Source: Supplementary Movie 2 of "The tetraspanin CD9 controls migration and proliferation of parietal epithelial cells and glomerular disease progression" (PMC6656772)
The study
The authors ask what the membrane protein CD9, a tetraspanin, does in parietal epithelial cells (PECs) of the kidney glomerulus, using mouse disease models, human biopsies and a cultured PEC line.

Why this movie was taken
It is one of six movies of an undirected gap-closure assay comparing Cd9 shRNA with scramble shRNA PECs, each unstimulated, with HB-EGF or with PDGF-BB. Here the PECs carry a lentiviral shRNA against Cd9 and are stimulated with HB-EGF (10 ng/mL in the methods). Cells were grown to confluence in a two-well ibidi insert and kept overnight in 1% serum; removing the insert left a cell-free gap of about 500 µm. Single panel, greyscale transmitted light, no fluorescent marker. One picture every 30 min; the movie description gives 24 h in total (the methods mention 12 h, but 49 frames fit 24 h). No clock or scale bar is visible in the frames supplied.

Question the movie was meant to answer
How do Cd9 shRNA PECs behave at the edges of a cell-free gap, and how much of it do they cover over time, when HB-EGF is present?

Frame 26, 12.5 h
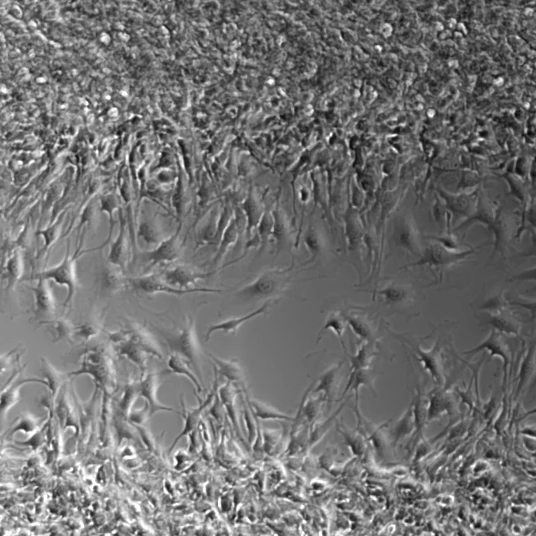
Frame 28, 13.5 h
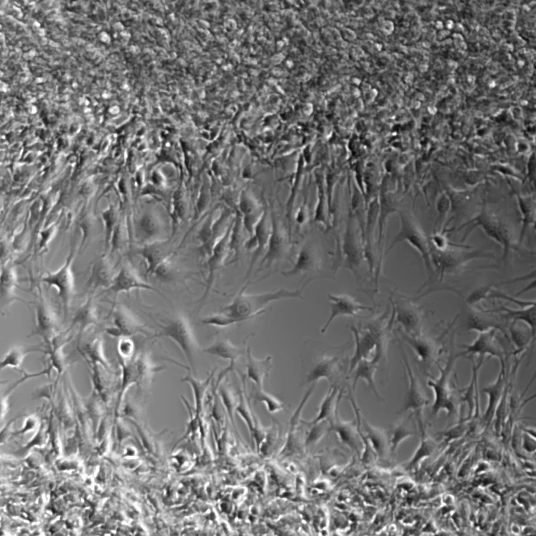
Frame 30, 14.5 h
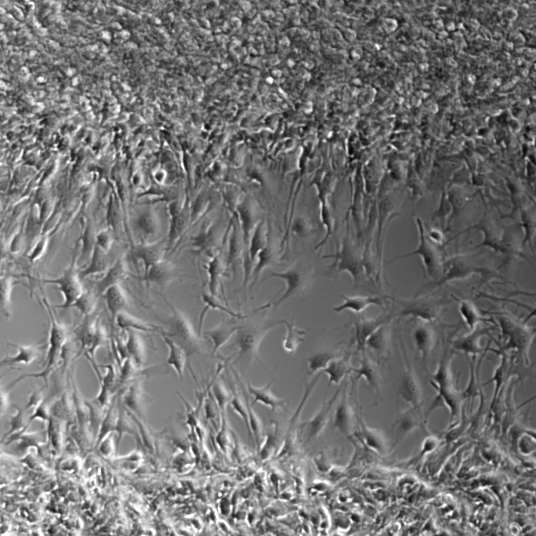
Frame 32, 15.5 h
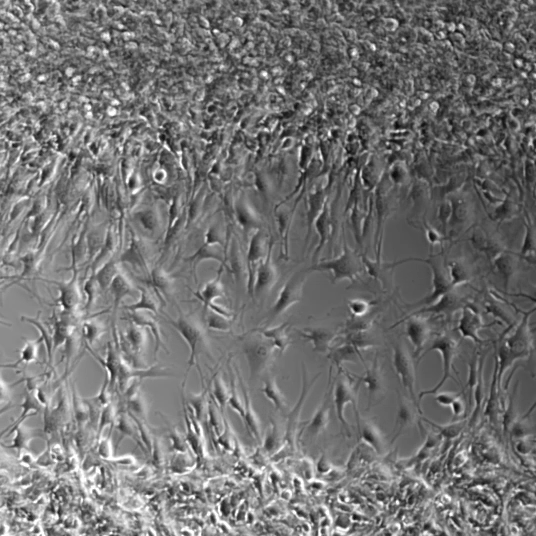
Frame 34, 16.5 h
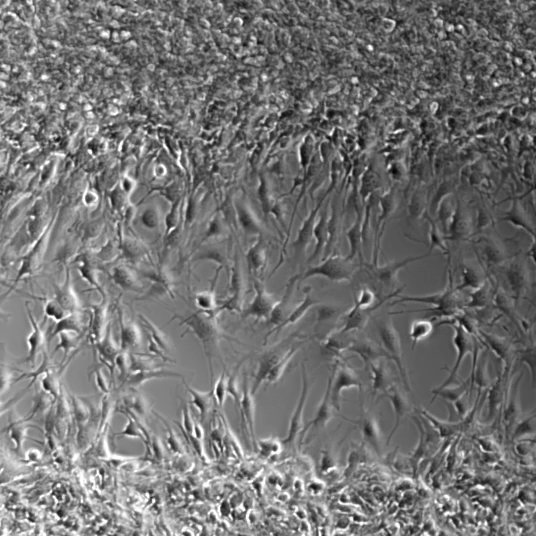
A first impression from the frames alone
The dense sheets stay near their original margins while the invaded zone remains thin and perforated. Seen: at 24 h the change from crowded to sparse cells still lies close to both starting edges, within roughly a few tens of µm. It is especially straight at the lower sheet, where some cells lie parallel to the old edge while cells just beyond point across the gap. Thousands of square µm of bare substrate sit beside a crowded reservoir. Established: in cohesive epithelia, followers are normally pulled and pushed into the free space, which smooths the density step. Inference: border rows left, but tension or crowding relief was passed poorly to the rows behind. Weak junctional coupling, jamming of the reservoir, or a physical or matrix 'memory' of the insert wall could each do this. My notes describe scramble sheets refilling the zone densely, which would make this a candidate CD9-linked failure of follower recruitment, distinct from slow leader speed.

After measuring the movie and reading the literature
Cell sheets advance, then draw back
In one movie of kidney cells depleted of CD9 and given HB-EGF, both dense sheets first moved into a gap with the rows behind following, then from about 12 hours crept a few micrometres back towards their starting lines while the middle stayed thin and full of holes.

What cannot be settled comes first: there is one movie per condition and no rescue, force or adhesion measurement, so cause and the link to CD9 are untested.

The first reader saw that, after 24 hours, Cd9 shRNA PECs in HB-EGF still show a crowded-to-sparse step close to the original margins, with holes beyond it. That is correct. The fitted steps lie 13 and 6 px (about 22 and 10 µm, inferred scale) inside the old edges, and the zone has 0.61 of the border's texture against 0.89-1.12 in scramble sheets. Bare area falls to 5% by 15.5 h and only to 3% by 24 h; scramble and PDGF-treated knockdown sheets reach zero. The claim of an especially straight lower step failed.

The proposed reason, that pull was not passed to the rows behind, fits the motion only in part. In the first six hours deep cells of the upper sheet moved gapwards at 0.76-0.88 px per frame, near or a little below scramble; the borders, especially the lower one, were slower. Recruitment was reduced, not absent, and it was not sustained. From about 12 h both sheets turned round. Between 12 and 24 h about 108 of 120 upper and 54 of 77 lower patches moved outward by more than 3 px, and none inward. The retreat is small, about 12 and 9 µm, but appears in all six field thirds and after blurring. Opposite directions exclude drift as the cause; fading with depth and no sideways gradient argue against magnification. At the lower old-edge row itself the late speed is not distinguishable from zero.

Basal knockdown reverses weakly, mainly in its upper sheet (59 of 120 patches; 15 of 81 below). In the three scramble movies and knockdown with PDGF-BB only 8 of about 690 patches moved outward. A general CD9 failure is therefore too broad. Jamming and wall memory fit poorly: the same sheets moved both ways, and every dish had a wall.

My preferred reading, inferred at 0.4, is that weakly attached cells in the thin zone cannot balance a contractile sheet, which shortens back. The paper's lower beta-1 integrin, delayed adhesion and reduced FAK activation fit this. Low cell supply probably adds to the thinness, and dish differences are not excluded.

The source reports slower closure and plots area to 12 h, just as reversal begins; 24 h areas are in a file I could not read. The nearest other paper opened finds slower MDCK expansion after CD9 depletion; keratinocytes speed up. I found no report of withdrawal in an open-access search.

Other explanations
(1) First reader's idea, poor transmission of pull to rows behind or weak junctions: 0.12 as a full account. Against: early deep motion of the top sheet near control, and both sheets reverse across their width. For: the bottom border moved less than scramble (1.18 against 2.63-2.95 px/30 min) and even the top border was slower (1.56 against 1.96-2.25). (2) Jammed reservoir 0.05: the same sheet moved forwards, then backwards. (3) Memory of the insert wall 0.05: all six dishes used an insert and four filled. (4) Slow migration plus low proliferation, too few cells to fill the zone: 0.25 as a full account of thinness. For: slow closure, and lower Ki67 after PDGF. Against: this predicts decaying inward flow, not reversal, and Cd9 shRNA PDGF was slow yet did not reverse. (5) Pressure from cells inside the zone: 0.07; it is sparse with free holes. (6) Imaging artefact 0.05: drift cannot move the two sheets in opposite directions, though upward drift of up to 0.13 px/frame could shift the top/bottom split by about 3 px; magnification would be greatest far from the centre and show in x, but motion fades with depth and late x-velocity has no gradient; blurring changes nothing. Lower contrast in the main movie biases absolute texture and blob counts, less so ratios and motion. (7) Dish-to-dish difference in seeding or gap width (main 293 px, others 244-284): 0.35 as the reason for the contrast with controls; not excluded.

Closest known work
Nearest opened: PMC6656772 (source; passages and Fig. 5): same cells; slower area closure, weaker adhesion, less ITGB1 and FAK activation. Left as new: the sheets' flow after 12 h, its reversal, and the step near the old margins. PMC8784505 (opened passages): CD9 depletion slows MDCK sheet expansion after stamp removal, in a proposed alpha3beta1 integrin complex; endpoint speed, no reversal in the passages read. PMC10365154 (opened passages): CD9 overexpression reduces HaCaT collective electrotaxis; opposite direction. PMC3797697 (opened passages): CD9 silencing speeds HaCaT scratch closure; opposite sign. PMC8631670 (opened passages): cd9 loss delays the zebrafish lateral-line primordium with normal organisation. Not opened, search abstract only: PMC8786814, theory of traction against contractility in monolayer wetting; PMC13290391, HB-EGF raises edge traction and bulk stress but speeds migration.

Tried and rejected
Dark-blob counts as cell density (17.9 per 1e4 px2 in main against 35.0-50.8 elsewhere): same direction but contrast-dependent, not used. Straight lower step: not supported. Drift, magnification and focus as the cause of the reversal: rejected. Fewer patches survived tracking in scramble (37-110 per side, of 240-280 seeds for both sides), so wide-strip correlation was used as a second method; there scramble basal and HB-EGF each have one top third near zero (-2 to +3 px), the rest inward. Mitoses and deaths were not counted, so the share of proliferation is unknown.

